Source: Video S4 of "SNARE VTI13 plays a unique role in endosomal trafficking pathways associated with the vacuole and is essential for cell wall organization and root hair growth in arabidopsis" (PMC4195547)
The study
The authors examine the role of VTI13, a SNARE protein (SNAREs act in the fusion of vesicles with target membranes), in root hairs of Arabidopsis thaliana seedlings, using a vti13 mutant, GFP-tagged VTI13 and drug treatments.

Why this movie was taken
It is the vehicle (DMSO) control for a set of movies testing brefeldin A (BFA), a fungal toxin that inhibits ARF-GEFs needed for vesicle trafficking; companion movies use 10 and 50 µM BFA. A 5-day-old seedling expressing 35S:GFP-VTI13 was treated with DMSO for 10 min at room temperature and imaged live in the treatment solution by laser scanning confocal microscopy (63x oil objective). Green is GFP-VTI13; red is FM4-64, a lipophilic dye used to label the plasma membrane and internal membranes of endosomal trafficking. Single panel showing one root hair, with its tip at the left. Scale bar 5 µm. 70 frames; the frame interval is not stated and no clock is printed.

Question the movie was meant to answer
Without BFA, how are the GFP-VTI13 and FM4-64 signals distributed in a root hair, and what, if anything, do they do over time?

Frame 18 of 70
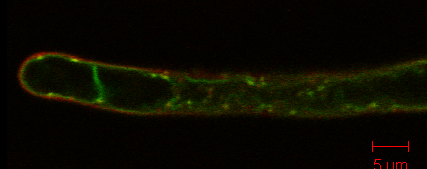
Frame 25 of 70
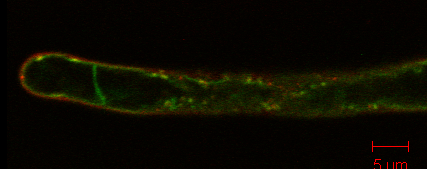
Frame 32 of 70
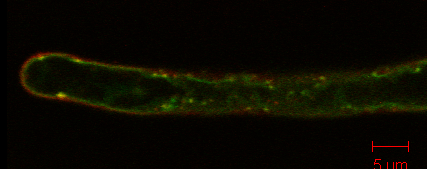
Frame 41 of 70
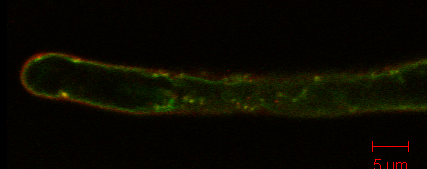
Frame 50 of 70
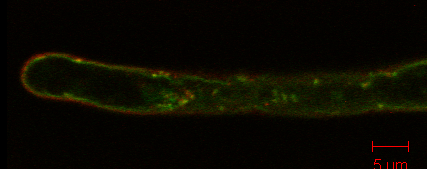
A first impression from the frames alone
A vacuolar partition opens from one side and its membrane is carried basally as a clump. Seen: the sheet bows, thins and dims on its upper side, detaches there around frame 27, leaves a stub at the opposite foot that thickens into a GFP-VTI13-rich clump (frame 30), and the clump and a diffuse haze then move toward the base. FM4-64 stays low. Knowledge: the related SNARE VTI11 acts in vacuole fusion, and an unlabelled-by-FM4-64 sheet between two dark lumens is best read as apposed tonoplasts. Inference: this could be two vacuolar compartments merging, with boundary membrane and trapped cytoplasm recoiling as a strand. The asymmetric failure and clump are more specific than simple fading. The haze behind the sheet before the break keeps a swing out of the optical plane open.

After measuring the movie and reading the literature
Sheet across a vacuole opens from one side
In one living root hair, a thin membrane layer crossing the vacuole fades from one side and its remaining foot thickens and moves toward the hair's base, but a single optical slice cannot show whether two vacuoles joined or a sheet merely pulled back.

The decisive tests, a z-stack and exchange of a lumenal dye, cannot be run on this movie. Whether two vacuoles fused is therefore untested.

Near the tip of this one control root hair, the vacuole is crossed by two thin green lines. The second line (1 of 2) is lost from one side. From frame 20 to 29 its upper end falls from 92 to 4.5 grey levels above the lumen, while its foot holds and thickens to 107 at frame 30 (pictures). The foot becomes a clump that moves 1.8 µm basally between frames 30 and 31. Faint peaks then suggest about 7 µm in all, if they are the same body. A haze behind it retreats at about 0.25 µm per frame until frame 52. Walls keep their brightness, so bleaching or lost focus is not the cause.

The first reader's 'FM4-64 stays low' is right for the sheet but wrong for the clump, where the red-to-green ratio rises from below 0.07 to 0.51. The clump thus holds an endosomal body, presumably in trapped cytoplasm. A red spot was at the foot before the opening, so an endosome moving off by coincidence remains possible.

Other measurements also count against a clean break. The line dims in place while still spanning the lumen, with haze already behind it, so some membrane may be leaving the plane. Yet haze does not rise as the sheet falls over frames 22-29, and total signal recovers at frames 30-31, so material enters the plane too. The first sheet, in frames 1-4, fades mostly in its middle, leaving a stub on the upper wall and no clump. No clean repeat was seen in 0 of 5 other movies, judged by eye.

The paper places GFP-VTI13 on the vacuolar membrane, so the line is best read as a thin cytoplasmic layer between two tonoplasts, though a strand would look alike in one slice. I favour retraction of that layer. In tobacco cells, cavities that look separate in single sections were one vacuole joined through gaps in such sheets (PMC1190192), which weakens the fusion reading.

Fig. 5A prints both sheets without comment, and the text mentions vacuole-membrane movement in general. Mobile sheets and strands with cytoplasm-filled tips are already described (PMC4411111). What remains new is a single recorded instance in a root hair, with no mechanism shown.

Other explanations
1. Fusion of two separate vacuoles (first reader's inference), about 0.15. For: two dark lumens become one dark profile; VTI11 acts in vacuole fusion. Against: no continuity test; apparent separate cavities in single sections were one vacuole in 3-D (PMC1190192); seen in one hair only.
2. An intact membrane swinging out of the optical plane, about 0.23 as the whole story. For: dimming in place and early haze. Against: a full transverse partition should still cross a mid-plane, yet no line spans the lumen after f32; haze does not rise as the sheet falls over f22-29; the foot thickens.
3. Bleaching or whole-field defocus, about 0.02: walls hold over f20-30.
4. For the clump alone, an endosome already at the foot that happens to move off then, about 0.35. For: red at the foot by f16-20. Against: it swells as the sheet goes.

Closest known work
Nearest: PMC4411111 (opened by passages): vacuoles have transient, highly mobile strands, sheets and bulbs; strands may be cross-sections of sheets; cytoplasmic GFP can label the tips of strands. Same: mobile sheets, cytoplasm-rich tip. Differs: other cells, elongating strands.
PMC1190192 (opened by passages): tobacco tonoplast sheets with gaps; separate-looking cavities continuous in 3-D. Differs: no live opening of a sheet in the passages read.
PMC5181587 (opened): wortmannin-induced vacuole fusion in zig-1 (vti11). Differs: drug and mutant.
PMC10659295 (opened): guard-cell vacuole fusion model; unstimulated fusion taken as rare.
PMC12716901: search abstract only.
Left as new: one recorded instance, in an Arabidopsis root hair with GFP-VTI13, of one-sided loss with an FM4-64-positive foot; no new mechanism.

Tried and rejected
Rejected as causes: bleaching and global defocus (wall brightness), splice and saturation, red bleed-through (red/green ratio at similar green). Conversion of sheet signal into haze was tested and did not balance over f22-29. First clump search failed after f31 because basal cytoplasm dominated; local background removal gave only weak peaks after f31. Lowest-band trace after f31 follows the wall and was not used. Haze-edge values after f52 failed and were dropped. Lumen GFP cannot test mixing because GFP-VTI13 is membrane-bound.

